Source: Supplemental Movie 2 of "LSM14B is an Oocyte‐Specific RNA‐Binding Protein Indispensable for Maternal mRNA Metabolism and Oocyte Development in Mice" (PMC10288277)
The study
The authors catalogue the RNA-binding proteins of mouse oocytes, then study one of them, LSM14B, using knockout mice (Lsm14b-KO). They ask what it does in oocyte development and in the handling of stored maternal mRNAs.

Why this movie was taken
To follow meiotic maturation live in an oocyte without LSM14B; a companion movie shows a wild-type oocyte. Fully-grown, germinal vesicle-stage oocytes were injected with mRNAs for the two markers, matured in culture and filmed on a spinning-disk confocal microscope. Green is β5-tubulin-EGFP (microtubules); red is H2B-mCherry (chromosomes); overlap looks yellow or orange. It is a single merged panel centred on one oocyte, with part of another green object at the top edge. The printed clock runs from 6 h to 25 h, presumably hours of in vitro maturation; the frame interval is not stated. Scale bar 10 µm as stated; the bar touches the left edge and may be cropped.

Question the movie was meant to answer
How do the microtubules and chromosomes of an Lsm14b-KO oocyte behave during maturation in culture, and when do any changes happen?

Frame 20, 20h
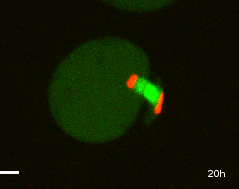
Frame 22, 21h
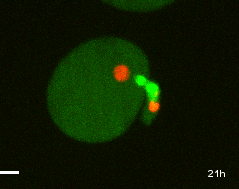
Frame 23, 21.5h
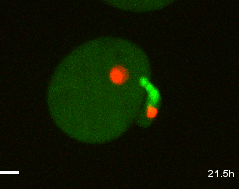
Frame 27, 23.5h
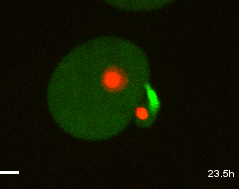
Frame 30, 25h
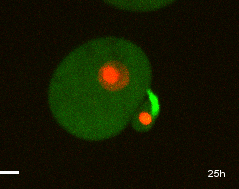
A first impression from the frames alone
The oocyte builds a growing nucleus-like body after meiosis I instead of a meiosis II spindle. Seen: the retained H2B set is compact at 20.5 h, round and swollen by 21 h, and widens until about 24.5 h. It never gathers β5-tubulin. Established: a wild-type oocyte keeps its chromosomes condensed and builds a second spindle straight after the first division. Inference: CDK1 did not rise again after anaphase I, so the cell left M phase fully and assembled a nucleus. Swelling begins while the central spindle is still being compacted, so the cell shows no sign of a meiosis II attempt that later failed. This is the movie's clearest abnormality, probably the authors' main point, and matches another Lsm14b knockout cited in the notes.

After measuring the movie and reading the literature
Mutant egg rebuilds a nucleus after first division
After its first meiotic division, the filmed mouse egg cell lacking LSM14B turns its remaining chromosomes into a growing nucleus instead of building the second spindle, which is what the authors themselves report.

In a normal mouse oocyte the chromosomes left after the first division stay condensed and are captured by a second spindle. The reader saw the filmed knockout oocyte instead inflate its chromosome set. That is correct for the one knockout oocyte filmed, and for a second printed as stills.

The retained set holds at about 155-160 pixels from 19.5 to 20.5 h, then grows in every interval, from 257 pixels at 21 h to 745 at 25 h. The polar-body set ends at its starting size, so gain and focus are not responsible. Red in the retained set rises about fourfold, within the limits of saturation. One measurement corrected me: cytoplasmic red seemed to drop as swelling began, but the neighbouring oocyte dimmed in the same frame. Corrected for the neighbour, the cytoplasm loses roughly 45% by 22.5 h. I infer that the body takes up soluble H2B, as a working nucleus would; no envelope marker tests this, and tubulin is not visibly excluded.

From 21 h tubulin over the body equals that around it, while the wild-type set scores 1.7-2.5 times its cytoplasm in 17 of 17 frames from 17 h. Wild-type microtubules return within about 1.5 h of anaphase, and no swelling follows. Swelling at 21 h with the central spindle still bright favours direct passage into interphase. An attempt shorter than the 30-min interval cannot be excluded.

The source paper says this. Eighty per cent of ovulated knockout eggs hold a pronucleus, and the movies are cited as confirming it. Figure S2B prints this oocyte as KO2 and a second, KO1, each with a nucleus-like body in brightfield. Cyclin B1 fails to recover in Figure S3; Figure 3E shows more WEE1 and inhibitory CDK1 phosphorylation, and rescue by a WEE inhibitor; Figure 7 draws the same model. CDK1 activity at 19-22 h remains inferred: the blot is of GV oocytes.

A second Lsm14b knockout reports the same end state and inhibitor effect. Mastl loss, EML1 knockdown and nicotinamide or flavopiridol give it too.

A small unreported detail remains: a dense H2B core overlies a refractile body in both knockout oocytes, by eye, while DNA stain in other eggs surrounds a dark sphere. This is untested and may be a reporter effect.

Verdict: real, correctly read, already the paper's main point.

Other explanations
1. MII spindle attempted, then lost: under 3%. No tubulin gathers on the retained set in any frame from 21 h; wild-type has microtubules around its chromosomes again within about 1.5 h of anaphase (14 to 15.5 h). An attempt shorter than 30 min, or masked by the midzone at 19.5-20.5 h, is not strictly excluded. 
2. Death or pyknosis: under 2%. The set enlarges smoothly; PD166285 returns such eggs to MII. 
3. Optical artefact (defocus, plate tilt, saturation): under 2%. Polar-body set stable, brightfield shows a nucleus. Saturation does hide core detail. 
4. Phototoxicity or reporter overexpression: under 3%. Absent in the more brightly labelled wild-type oocyte (1 of 1), present in ovulated knockout eggs that were not filmed (80%).

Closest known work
Nearest: PMC10288277 (opened), the source; same oocyte, same conclusion. PMC10425512 (opened): independent Lsm14b knockout, pronucleus after first polar body with residual central spindle, low CCNB1, high pCDK1-Y15, prevented by PD166285; evidence in the passages read is fixed-cell, not live H2B/tubulin. 
PMC4662447 (opened; summary of Adhikari 2014, original not opened): Mastl-null oocytes, delayed polar body, then nucleus, persistent central spindle, no Cdk1 rise. PMC8194061 (opened): EML1 knockdown, same end state, PD166285 drives progress to MII. PMC4418673 (opened): nicotinamide or flavopiridol, same state by drug. 
PMC6101414 (opened): nucleolus precursor bodies and H2B-mCherry in mouse pronuclei after fertilisation or cloning. PMC5440048 (opened): eGFP-H2B zygotes with nucleoli marked. Neither text read settles whether H2B enters them. 
Left as new: only growth numbers for one oocyte and an untested hint about the dense core.

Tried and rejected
Whole-image gain as the cause of swelling: rejected by the stable polar-body set. Abrupt loss of cytoplasmic red at 21 h as a sign of import: rejected, since the neighbouring oocyte dims too; only a later relative fall survives. Tubulin exclusion as an envelope test: uninformative, body equals ring. First cytoplasm mask in a check lay partly outside the cell; its 'cyt' values are discarded. Micrometre sizes not given: scale bar is cropped.

